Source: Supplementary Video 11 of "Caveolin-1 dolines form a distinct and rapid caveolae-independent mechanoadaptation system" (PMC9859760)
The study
The authors ask what the membrane protein caveolin-1 (Cav1) does at the plasma membrane, and how cells cope with mechanical force, with and without its partner PTRF (cavin-1), which is needed to build caveolae, small flask-shaped membrane pits. They use mouse embryonic fibroblasts (MEFs) lacking PTRF (PTRFKO), with Cav1 or PTRF put back.

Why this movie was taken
It shows a PTRFKO MEF electroporated with Cav1-GFP plus an empty vector, so without PTRF. A companion movie shows a cell given Cav1-GFP plus PTRF. No drug treatment is stated for this one. Single panel: green is Cav1-GFP, black is background. TIRF microscopy (100x objective, 488 nm excitation) lights only about 110 nm next to the coverslip, so signal comes from at or near the cell's lower surface. The methods give 840 ms per acquired frame; about half the file's frames are repeats. No clock or scale bar is seen in the first and last frames; total time is not stated.

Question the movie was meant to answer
How does the Cav1-GFP signal near the lower cell surface behave over time, in number, size, brightness and position, when PTRF is absent?

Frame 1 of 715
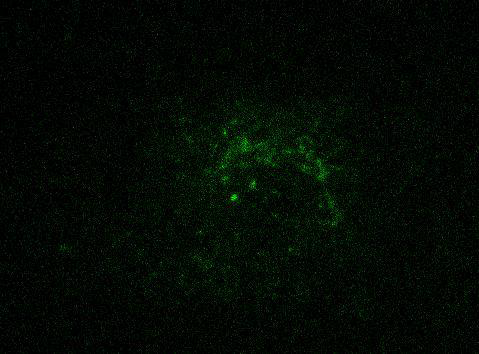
This mouse fibroblast makes Cav1-GFP but lacks PTRF, so its caveolin-1 has lost the coat partner needed to build caveolae. Cav1 is a cholesterol-binding protein embedded in the inner leaflet. Other work shows that it forms small oligomers early in the secretory pathway and travels through the Golgi to the plasma membrane, where cavins gather many of them into a stable pit of roughly 60-80 nm that can flatten when membrane tension rises. Without PTRF, Cav1 still reaches the surface but stays in non-caveolar assemblies, often called scaffolds, which are expected to be smaller and more mobile. The movie asks how long such assemblies last, and whether they move or cluster, at the cell's lower face.

At the start, Cav1-GFP is sparse there: one compact bright spot and a second dimmer one lie inside a patchy arc, with faint, diffuse signal beyond it. The compact spots could be Cav1-rich vesicles or clusters of scaffolds; brightness alone cannot separate them. The arc borders a darker area, possibly the nucleus, so it may be Golgi or endosomal Cav1 close to the coverslip rather than surface protein. The haze probably includes dispersed scaffolds too small to resolve, though it is barely above noise. One frame says nothing yet about mobility.

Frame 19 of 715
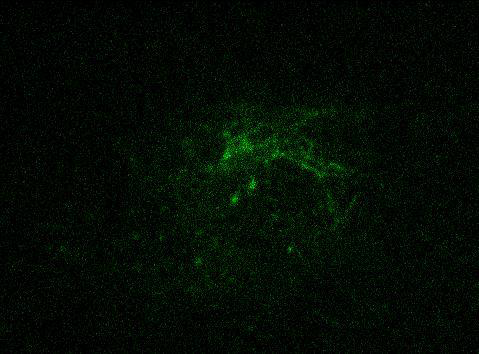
Cav1-GFP in this PTRF-lacking cell sorts into two behaviours over what is probably 7-8 s, if half the frames are repeats. The two compact spots inside the arc stay in place, now at similar brightness, and a fainter third spot across the dark area also persists. So some Cav1 assemblies are held still without PTRF, perhaps as clusters bound to the cortex or as docked vesicles; their flicker is too small to count as gain or loss.

The arc, by contrast, rearranges. Its patchy signal resolves into connected strands, with new thin ones extending from its far end, while the arm curving down the side thins and breaks up. Remodelling this quick fits tubules of an internal membrane, such as ER, Golgi or recycling endosome, moving in and out of the thin illuminated layer, and favours the earlier internal-membrane reading. Folds in the lower membrane remain possible, and sharpness varies between frames, so some strands may only be clearer now.

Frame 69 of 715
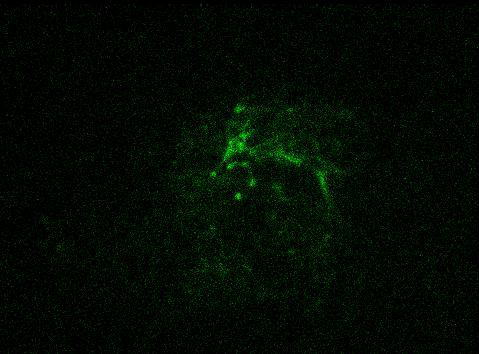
The internal-looking Cav1 network keeps remodelling over roughly 20 s, if half the frames are repeats, while the paired compact spots keep their places, one steady and the other wobbling to and fro by about its own width. The side arm that had thinned re-forms as a straight strand and persists to the end of this interval, so its earlier break-up was temporary. At the arc's other end, patchy signal gathers into dense, branched strands, and a thin hooked strand now reaches from there toward one of the paired spots, with small puncta nearby.

Straight strands that come and go suggest membrane tubules drawn along microtubules, probably from Golgi or recycling endosomes. The hook raises the possibility that this spot is an endosome or carrier linked to the network rather than a surface scaffold, though one frame cannot show a connection or cargo transfer. The third spot lasts most of the interval but is barely detectable now; it may have left the illuminated layer or only dimmed. A new Cav1 body, meanwhile, appears abruptly inside the arc in the last few seconds, nearer the paired spots than the third one is, and soon draws out into a short strand. It probably came from deeper in the cell, because sharp earlier frames show nothing there.

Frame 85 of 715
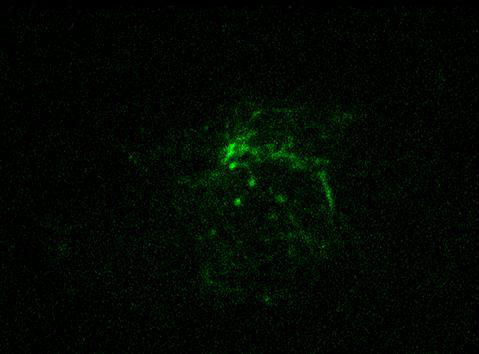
Cav1 bodies inside the arc stay local in this PTRF-lacking cell over roughly 7 s, if half the frames are repeats, while the network around them keeps changing. One of the paired spots shifts by about its own width away from the other, which holds its position. This mainly brings it back to where it sat a few seconds earlier, so it looks like a body wobbling on a tether rather than one being carried along a track.

The body that recently appeared inside the arc alternates between a compact punctum and a short smear, as a small tubulating endosome would, though changing depth or focus could also blur it. The original third spot, farther from the arc, stays close to noise.

The hook breaks up and re-forms while its base stays as a bright punctum beside the arc, so a lasting link to the paired spot remains unproven. The side strand persists and lengthens slightly, whereas two outlying puncta near the dense end disappear. These mixed lifetimes still fit a dynamic endomembrane network with a few tethered assemblies.

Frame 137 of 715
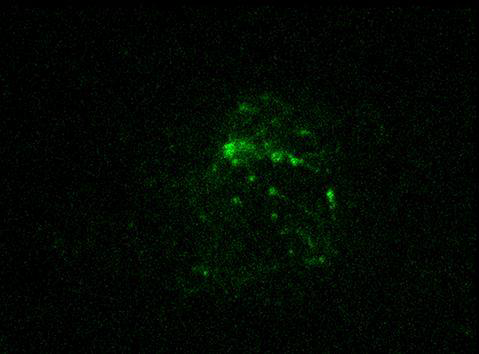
The Cav1-bearing network is breaking up into compact bodies, over roughly 22 s if half the frames are repeats. The side strand shortens around a bright lower tip, lengthens again, then loses its visible link to the arc and condenses into a bright rod with a short tail. Meanwhile the arc's middle gathers into two discrete puncta. A tubule that pinches off and recoils, or gathers its cargo into a carrier, would look like this; a linking segment lifting out of the illuminated layer would too. The rod's persistence in place argues against immediate fusion with the surface.

The paired spots stay within about one spot width of their places but dim. The newer body inside the arc shifts early by about two spot widths toward them, then stays put and brightens, sometimes trailing a tail, as a tubulating endosome would. The original third spot is faintly visible again at its old place, so its earlier dimming was not a loss. Because some assemblies dim while others brighten, bleaching or defocus alone is an unlikely cause; depth or Cav1 content probably changes individually. Fainter puncta come and go toward the far edge.

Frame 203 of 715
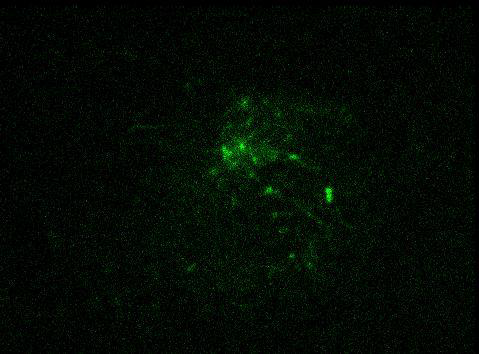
The Cav1-bearing membranes keep converting between tubules and compact bodies, over roughly 28 s if half the frames are repeats. The arc's two middle puncta first blend into a wavy strand, which straightens and shrinks to a single punctum, so the earlier break-up was partly reversible. Midway, thin strands almost bridge the arc to the rod, then vanish; separation of the rod was therefore not clearly final. The rod itself loses its tail, becomes briefly two-lobed and stays put as the brightest body, suggesting a tethered carrier or endosome rather than a mobile surface scaffold.

Beyond the dense end, fine curved strands appear, and later one bright tubule reaches a distant punctum; it disappears, leaving puncta near its base and tip. Retraction, scission or lifting out of the illuminated layer could each explain that.

The tailed body inside the arc extends a beaded strand more than once. Midway the body itself is drawn out into that strand, its rear end slipping back by about two spot widths, and within about 4 s it rounds up again close to where it began, with only a short or faint strand left. Body and strand therefore look like one continuous membrane that can be pulled out and recoil. This strengthens the endosomal reading, although no endosome marker confirms it.

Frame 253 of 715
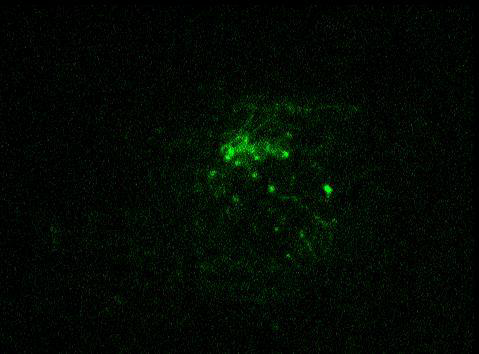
The Cav1-rich compartment pulls together at its dense end while still sending out tubules, over roughly 21 s if half the frames are repeats. Patches there and along the arc join into an almost continuous band ending in a bright punctum, and a straight spike grows from the dense end, then fades. Membrane fusion or clustering could do this, as could the compartment settling closer to the coverslip; focus also sharpens midway, so the gain in brightness is not clear evidence of added Cav1.

The tailed spot inside the arc barely moves, yet its strand appears wavy, then long and straight, fades, returns bright, and finally shows a gap at its base. Repeated extension in much the same direction suggests tubules drawn along a shared track, probably a microtubule, with the gap a possible scission. The rod contracts into a compact body with a short tail, still in place. Several small puncta near the dense end also hold position, so immobile Cav1 assemblies persist without PTRF, though whether they are at the surface remains unknown.

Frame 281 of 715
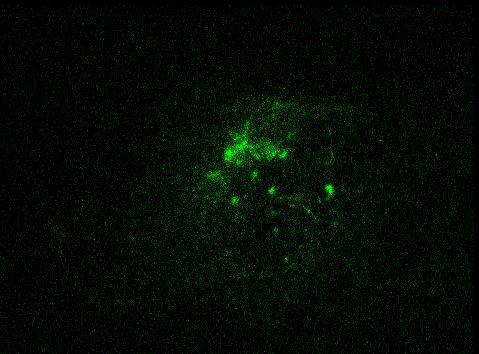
The tubule beside the tailed Cav1 body comes apart and returns at least twice, over roughly 12 s if half the frames are repeats. The broken strand becomes one long, thin line, loses its near end, and a moment later nearly all of it is gone; within about a second its long far part is back in the same place. The near end then drops out again, returns, and finally a short strand lies beside the body with a bent segment further out. Meanwhile the body barely moves. An anchored endosome that sheds tubules along one microtubule would lose its strand in this way, but such a quick return on the same line fits better with one intact tubule that bobs in and out of the illuminated layer.

A separate punctum with a tail, deeper in the dark area, vanishes early, by departure, lifting or collapse. The dense end stays compact, its fine beads blurring into a brighter mass while thin spikes fan outward and leave one prominent spike. The rod and small neighbouring puncta hold position, so anchored bodies and mobile tubules still coexist without PTRF.

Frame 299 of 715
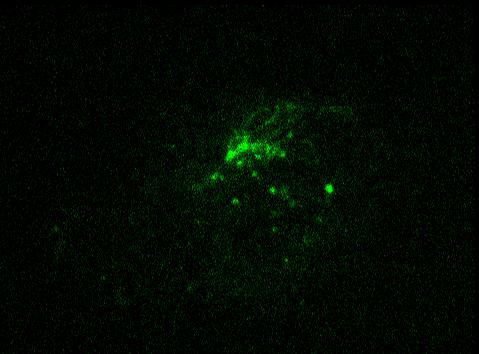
The tubule beside the anchored Cav1 body again appears and breaks up, within about 7-8 s if half the frames are repeats. It starts as a continuous line, fades and leaves a compact patch near the body, then returns as a long, straight strand ending near a small punctum. Moments later only a few faint beads remain, while the body stays put. Return along nearly the same line within a second or two suggests a fixed track, and again fits one tubule dipping in and out of the illuminated layer better than repeated release.

Between the arc and the rod, faint strands change shape and vanish without a lasting link. The dense end fans out several roughly parallel strands, as an endomembrane network drawn along microtubules might, though sharper focus probably exaggerates their emergence. The rod loses its tail and rounds up in place. Several small puncta also stay put, so immobile Cav1 assemblies still persist without PTRF.

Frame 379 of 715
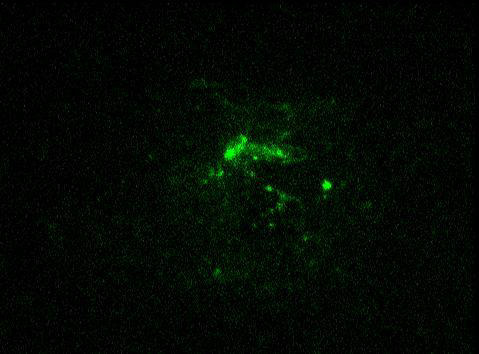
Cav1-bearing membrane here shifts from parallel tubules toward compact and branched forms, over roughly 34 s if half the frames are repeats. The strands fanning from the dense end are clearest early, dwindle to one or two faint lines, and are nearly gone by the end, while the arc becomes a smoother band with a faint loop beyond its tip. Retraction into the parent compartment would explain this, as would the strands lifting out of the illuminated layer. A separate thin curved strand also appears farther out.

Beside the anchored body, the membrane no longer forms one straight line. A compact patch develops arms and becomes a branched, beaded structure, which fits a tubulating endosome but makes the earlier single-microtubule picture too simple.

The rod is briefly two-lobed, then rounds up again without leaving. Two of the longest-lived puncta are lost instead: the original third spot fades out early, and one of the paired spots, seen since the start, dims, flickers and is gone by the end. Neither shows a burst or spread of signal to suggest fusion with the surface, so both probably left the illuminated layer or lost Cav1. The other paired spot stays. Without PTRF, even stationary Cav1 bodies therefore differ in how long they stay visible.

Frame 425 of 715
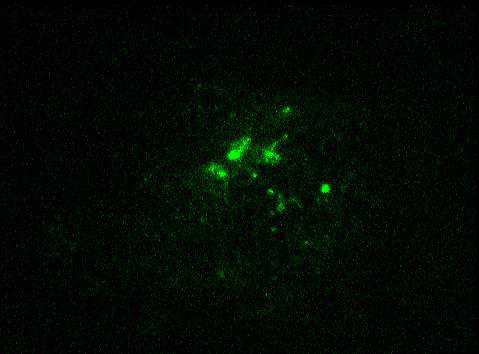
The Cav1-bearing arc divides into separate compact bodies over roughly 19 s, if half the frames are repeats. Its smooth band first shortens and gathers around its middle. The signal linking this cluster to the dense end then thins step by step, until two bodies face each other across a dim gap, the newer one keeping a straight spike. Pulling or constriction of one compartment into two could do this, as could a bridge rising out of the illuminated layer; the arc's earlier reversals make a lasting break unproven. Beside the dense end, hazy puncta sharpen late into a bright two-lobed patch, probably by clustering or settling closer to the coverslip.

The branched membrane near the anchored body changes more slowly: its outer arm fades and returns while its fork persists, so some tubulated forms are fairly stable. The rod is now simply round and tailless. It and several neighbouring puncta shift slightly together, suggesting whole-cell or stage drift rather than individual transport, so these Cav1 bodies remain anchored without PTRF.

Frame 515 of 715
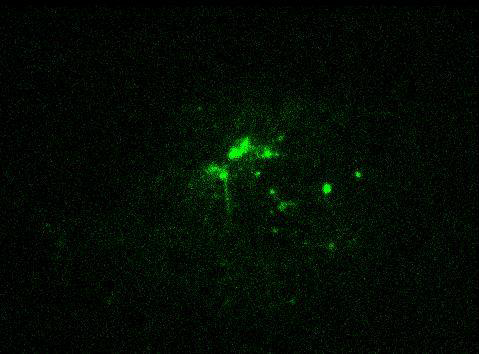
Cav1-bearing membrane here is fairly stable in its large bodies but restless in its tubules and small puncta, over roughly 38 s if half the frames are repeats. The two halves of the divided arc stay apart across a dim gap, so the break is now longer-lived, though a thin bridge out of view remains possible. The smaller half's spike thins near its base, leaving a separate segment, then a bright punctum near its tip that soon dims. This is a good candidate for tubule scission and carrier release, but lifting out of the illuminated layer would look similar.

The two-lobed patch repeatedly shows a faint strand, which strengthens late into a long, straight tubule, probably along a microtubule. The branched membrane simplifies to a patch with one short arm.

The rounded rod stays anchored, while a new punctum appears abruptly beyond it within one acquired frame. It then moves more than three of its own widths by the next frame, slows, and settles level with the rod, as a carrier rising into view and running a short way would. A long-lived punctum past the arc fades without a burst. Small Cav1 carriers probably move in and out of the near-surface layer without PTRF.

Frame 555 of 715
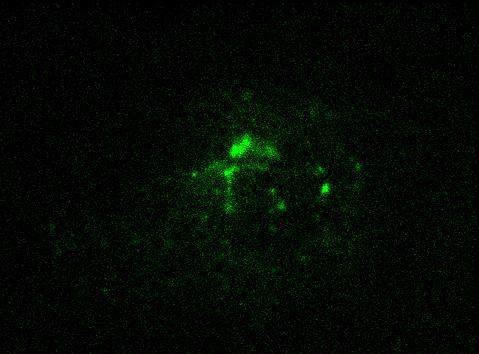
A Cav1-bearing punctum that had sat still inside the arc since the start, the remaining one of the original pair, sets off across the dark area, the clearest sign yet of directed transport in this PTRF-lacking cell, over roughly 17 s if half the frames are repeats. It stretches into a short dash, then advances in every acquired frame along one straight line, covering about 14 of its own widths in 7-8 s, and stops beside the rod. A diffraction-limited spot is at least about 0.2 µm wide, so its speed is probably 0.4 µm/s or more, in the range of microtubule motors. The unbroken path makes chance arrivals from depth unlikely, though neither motor nor microtubule is labelled.

A second membrane follows behind it: a strand grows from the two-lobed patch along the same line a few seconds after the punctum has left, nearly meets it once, then falls short and fades in its outer part. The punctum was therefore not pulled out of the patch; more likely both use one track.

The patch's other tubule persists, nearly perpendicular, so one compartment probably feeds tubules along more than one track. Its lobes thin as the strand appears, perhaps as membrane is drawn out. The smaller arc half turns diffuse, probably lifting away from the coverslip. The branched patch rounds up, while the rod stays anchored, so individual Cav1 bodies can switch from still to mobile without PTRF.

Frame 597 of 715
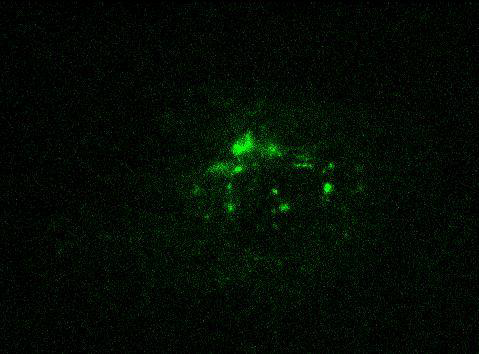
A second Cav1 body runs along the same line as the first, over roughly 18 s if half the frames are repeats. The strand from the two-lobed patch re-forms early as a thin line almost to the rod, while a bright bead on it moves steadily outward, about ten spot widths in roughly 7 s, a little slower than the earlier punctum. About halfway through, the line resolves into a row of beads. The moving bead stops short of the rod and remains there as a short dash, joined late by a faint parallel strand. Two runs on one line make a shared microtubule track more likely. The bead could be a carrier or the swollen tip of a tubule; the beaded line behind it might mark scission or pearling, or only undulation in and out of the illuminated layer.

The punctum that ran earlier stays beside the rod, so it has probably been captured there. The perpendicular tubule also becomes beaded, ending mainly as two puncta on its old line. The smaller arc half sharpens again into a compact body, so its earlier diffuse look was reversible. The punctum beyond the rod lingers near its place, then jumps about five spot widths near the end, flares briefly and dims, probably a carrier still moving. The rod and the puncta inside the arc stay in place, so without PTRF anchored bodies still outlast the tubules around them.

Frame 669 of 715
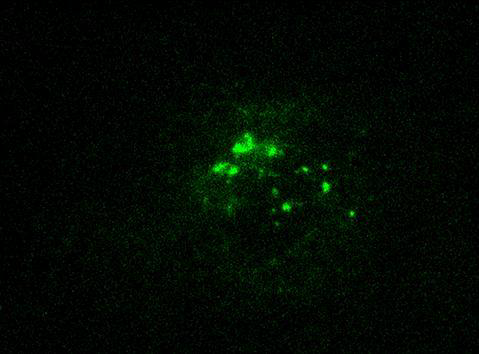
A Cav1-bearing tubule fragment now behaves as a separate, flexible piece, over roughly 30 s if half the frames are repeats. The dash left between the arc and the rod splits into puncta, swings into an oblique strand and shortens into one compact punctum that stays nearby. Recoil of a severed tubule into a carrier would do this, although neighbouring pieces exchanging in depth could look similar. Its turning means that at least this piece is not held along one straight track.

The punctum that earlier ran to the rod stays beside it and brightens, so it has probably docked there and settled closer to the coverslip, or gained Cav1. Beyond the rod, another punctum, faint at first, becomes bright within a few seconds and then holds its place to the end. It too has probably docked or become tethered near the surface; no spread of signal suggests fusion.

The two-lobed patch briefly seems to reach toward the arc, then gathers into two bright lobes, while its perpendicular tubule fades to haze. A thin strand crosses the dark area from it only transiently. The rod and inner puncta stay anchored, so without PTRF Cav1 again ends up mainly in compact bodies.

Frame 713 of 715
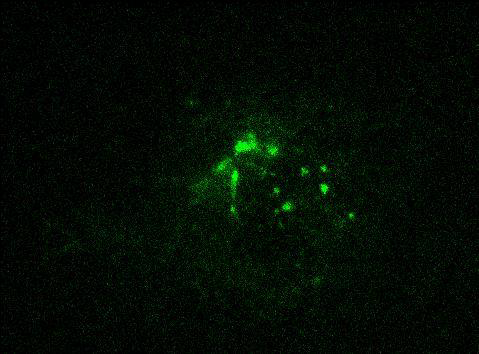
The two-lobed Cav1 patch turns back into tubules, over roughly 18 s if half the frames are repeats. Its inner lobe stretches stepwise into a straight, tapering strand along the line of the perpendicular tubule that had faded to haze, first patchy, then nearly continuous to a small punctum at its tip. Regrowth on the same line fits a membrane tubule pulled along a persistent track, probably a microtubule, so the earlier fading was not a permanent loss; an existing tubule settling toward the coverslip could contribute. The outer lobe elongates obliquely, with haze beyond it, while a thin curved strand from the patch into the dark area comes and goes several times in much the same place.

The punctum beyond the rod nearly disappears, then returns in place, as a tethered body changing depth would; fusion is unlikely. The rod, arc halves and inner puncta stay put. Without PTRF, Cav1 here therefore occupies both anchored bodies and restless, probably endosomal tubules, with no overall loss of the larger assemblies. How much of the signal is true surface scaffold remains unresolved, and PTRF's contribution requires the companion movie.

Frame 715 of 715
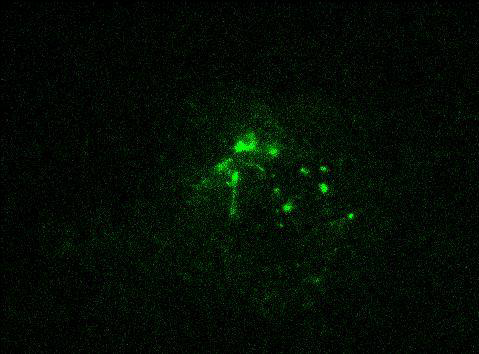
Over what is probably a single acquired frame, about 0.8 s, the Cav1-bearing system barely changes, and only its thin membranes differ. The straight tubule from the two-lobed patch keeps its line and roughly its length but looks thinner and more even, its tip punctum no longer distinct. Cav1 membrane may have redistributed along it, though a small change in depth or photon noise could do the same. The thin curved strand between the patch and the dark area is clear again after fading a moment ago, so this is a return of a strand seen several times before rather than new growth. A faint tail also seems to trail from the punctum beyond the rod, too weak in one frame to call a tubule.

The rod, both arc halves and most inner puncta stay in place. The movie therefore ends with anchored Cav1 bodies outlasting restless tubules without PTRF. Their endosomal identity remains an inference, and this near-surface view does not settle how much dispersed surface Cav1 lies in the faint haze.

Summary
Cav1 in this PTRF-lacking fibroblast occupies two kinds of membrane near the lower surface: compact bodies that mostly stay put, and tubules that extend, bead and vanish within seconds. If half the frames are repeats, the movie lasts about 5 min. Cav1 starts mainly in a patchy arc beside a dark, possibly nuclear area. By about 57 s (frame 137), part of it has condensed into separate bodies, including a rod that rounds up and stays in place to the end. Strands fan from the arc's dense end around 125 s (frame 299), and the arc splits by about 178 s (frame 425). From about 226 s (frames 537-555), a punctum that had sat still since the start runs in a straight line to the rod and stops beside it; a bead on a tubule from another patch then follows the same line (to frame 573). Their steady runs, at probably 0.3-0.4 µm/s or more, suggest motors on a microtubule. Elsewhere, depth changes could mimic extension and scission. Endosomes are a reasonable identity, but tubules continuous with the plasma membrane remain possible.

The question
The movie answers this partly. Without PTRF, Cav1-GFP signal in this cell is sparse and uneven. Resolvable bodies roughly double in number by frame 137, peak around frames 250-300, then level off or fall slightly, although focus affects the count. Size and shape vary, from puncta to rods and long tubules (frames 137, 299, 555, 715). The brightest spots become about twice as bright while the surrounding haze hardly changes, so Cav1 becomes more concentrated without obvious bleaching; settling toward the coverslip could contribute. The rod and the tailed body hold their places from frame 137 onward, but of the original three inner spots two fade out (by frames 329 and 365) and one travels. The movie does not resolve dispersed surface scaffolds or prove fusion or scission. In the companion movie with PTRF, many more puncta are spread over the footprint, yet a few curved strands also occur. A separate PTRF-lacking cell, treated with methyl-β-cyclodextrin, also has many surface puncta. With one cell each, neither the sparse signal nor the tubules can be credited to PTRF loss alone.

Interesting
Tubules and bodies repeatedly use the same lines (frames 253-299, 537-573 and 669-715). This could mean persistent microtubule tracks; moderate confidence. Two-colour TIRF with a tubulin marker, then nocodazole, would test it. Without cavins, Cav1 has been found to enter cells by the CLIC/GEEC route, whose first carriers are tubular [PMC3979662], so CD44 uptake and a cell-impermeant membrane dye should test whether these tubules come from the surface.

Cav1 shifts from a patchy arc toward compact, long-lived bodies (frames 1, 137, 715). These could be endosomes gathering Cav1 that cannot enter caveolae, perhaps for degradation; low confidence, because overexpression, light exposure or settling could contribute. Rab5, Rab11 and LAMP1 markers, endogenously tagged Cav1 and lower light doses would help.

Members of the original spot pair meet different fates: one fades without a burst (frames 299-379), while the other leaves and is captured beside the rod (frames 537-555). Tethering may therefore be reversible, with departure inward more likely than fusion for those that fade; moderate confidence for the run, low for the fading. Faster imaging with pH-sensitive Cav1 cargo, and TIRF at several depths, could separate these.

